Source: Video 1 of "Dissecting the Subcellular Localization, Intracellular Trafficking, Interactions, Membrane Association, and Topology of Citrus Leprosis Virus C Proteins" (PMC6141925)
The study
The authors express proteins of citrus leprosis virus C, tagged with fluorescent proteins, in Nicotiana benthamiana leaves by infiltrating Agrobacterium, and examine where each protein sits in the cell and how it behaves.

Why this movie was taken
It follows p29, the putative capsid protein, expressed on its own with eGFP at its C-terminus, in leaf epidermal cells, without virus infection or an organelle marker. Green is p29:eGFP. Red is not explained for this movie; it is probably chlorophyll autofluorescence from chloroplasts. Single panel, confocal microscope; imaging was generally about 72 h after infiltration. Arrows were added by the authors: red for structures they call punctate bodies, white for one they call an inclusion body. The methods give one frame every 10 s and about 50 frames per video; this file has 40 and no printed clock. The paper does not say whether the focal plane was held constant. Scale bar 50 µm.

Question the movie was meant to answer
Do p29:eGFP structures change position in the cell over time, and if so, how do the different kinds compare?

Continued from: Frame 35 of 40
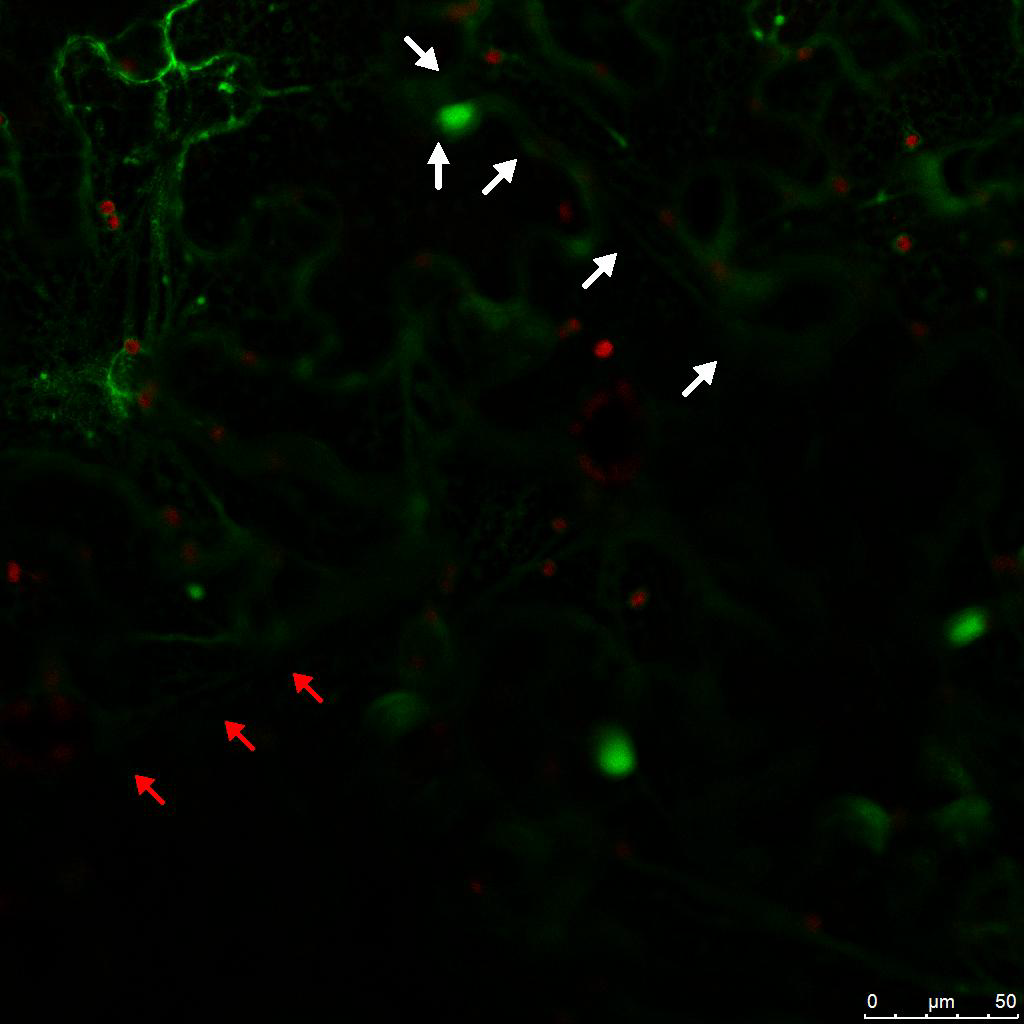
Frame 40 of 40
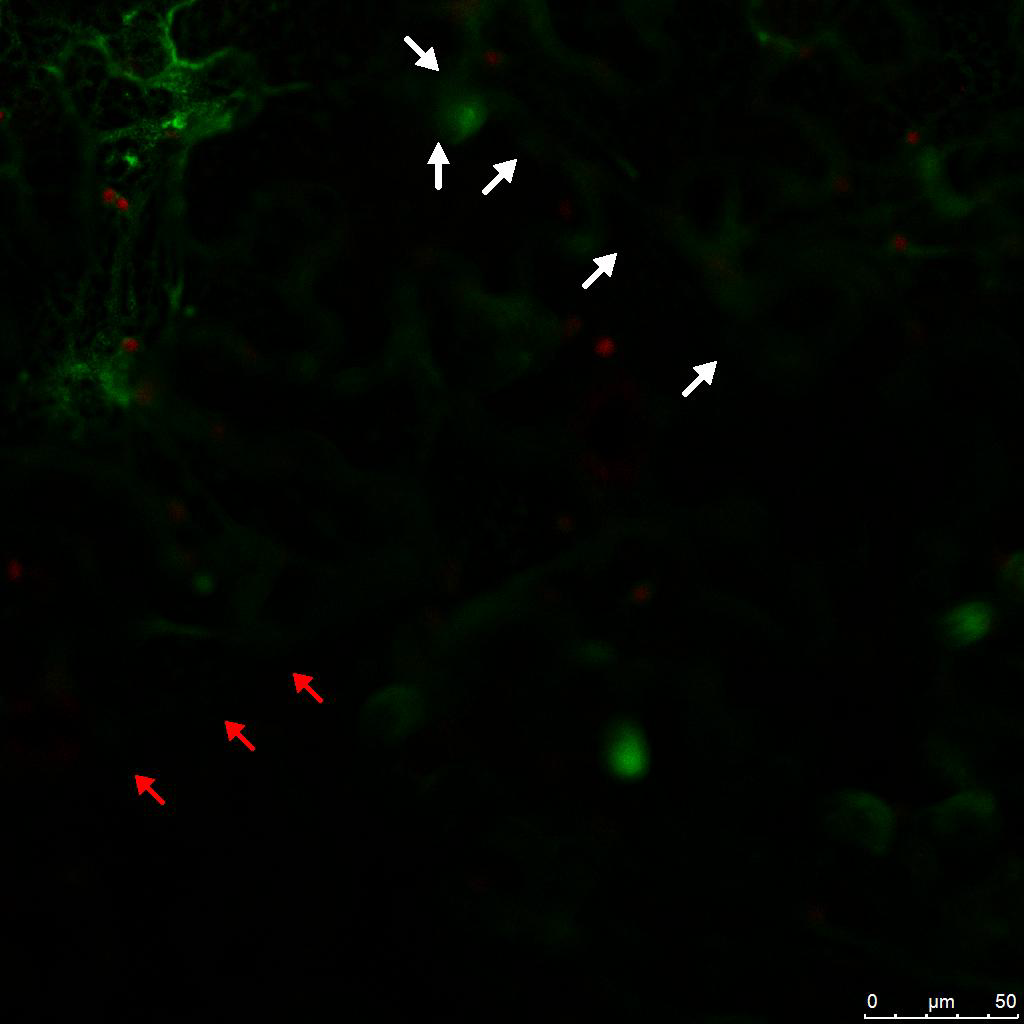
The p29:eGFP bodies that can still be followed end the movie in slow drift. The inclusion body moves only about 4 µm, two other compact large bodies about 2 and 4 µm and two small bodies about 4–5 µm, near 0.1 µm/s or less whatever their size. Weak local flow or tethering probably holds them, and blurring may add to these small shifts.

p29:eGFP and chloroplast signals fade together over much of the field, more consistent with a focal shift than with p29 loss. In the nucleus-containing cell, a lacy layer now spans the lobe and covers the nuclear rim, probably grazed cortical cytoplasm with its ER. The first image of this interval is a copy of the last, so the apparent jump and reversal there is not biological, and the true time step across it is uncertain.

Three fainter, stationary rounded structures now show curved, partly one-sided rims around darker interiors and are probably nuclei; counting them as immobile p29 bodies would overstate how often large bodies stay put.

Overall, p29 bodies do change position without other viral proteins: the punctate body was fastest, but both classes alternate between rest and transport, probably on host actin–myosin, which this movie does not test.

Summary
These leaf epidermal cells keep their cytoplasm in a thin layer around a large vacuole and in strands that cross it. p29:eGFP, made without other viral proteins, spreads through this cytoplasm, probably partly on cortical membranes, and also concentrates in bodies of different sizes. At the stated 10 s per frame, the arrowed inclusion body starts slowly and crosses its cell at up to about 1.7 µm/s (40–90 s). It then follows the lobed margin and nearly stalls at a strand junction (about 120–140 s). By 190 s it lies about 125 µm, in a straight line, from its start; it rests until about 240 s, then creeps at roughly 0.1 µm/s. An arrowed punctate body runs about 60 µm along an existing strand in roughly 20 s (about 270–290 s). Meanwhile strands branch, fray and widen around a probable nucleus, and another small body crosses a lobe there (about 300–330 s). Streaming driven by actin and myosin probably moves the bodies. By the end the bodies that can be followed only drift, and a focal shift probably explains most of the fading.

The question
P29:eGFP structures do change position, and the movie shows this clearly: the inclusion body moves in frames 1–20 while cell outlines hold still, and the punctate body runs in frames 28–30. The comparison between kinds is answered only partly. The punctate body was about twice as fast at its peak (3.4 against 1.7 µm/s), but it is one short run. Three other small bodies travelled at peaks of about 0.8–1.7 µm/s (frames 5–9, 11–13 and 31–34), no faster than the inclusion body, and another mostly crept (frames 20–40). Two compact large bodies shifted under about 10 µm over the whole movie, and the inclusion body both travelled and rested. Mobility therefore varied within each class. Few tracked bodies, changing focus, an unverified frame interval and one repeated image (frame 36 copies frame 40) limit the comparison.

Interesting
1. The inclusion body changes between teardrop, round, angular and elongated shapes as it travels. It may be a soft or liquid-like p29 assembly, although tilting through the focal plane contributes. Moderate confidence that it deforms, low that it is liquid. Photobleaching recovery and fast z-stacks would test this.

2. Three sites that held bright, compact signal in frame 1 look like faint, partly one-sided rims around darker interiors in frame 40. p29 bodies may sit against nuclei, or some "bodies" may be nuclei seen in another plane. Moderate confidence that these are nuclei, low for an association. A histone marker with z-stacks would decide.

3. A long strand lies along the inclusion body's earlier route in frames 20 and 30. Large cargo may follow strands, or its passage may thicken them. Low confidence in either direction. Co-imaging an actin marker with p29, then applying latrunculin B or expressing dominant-negative myosin XI tails, would separate these.

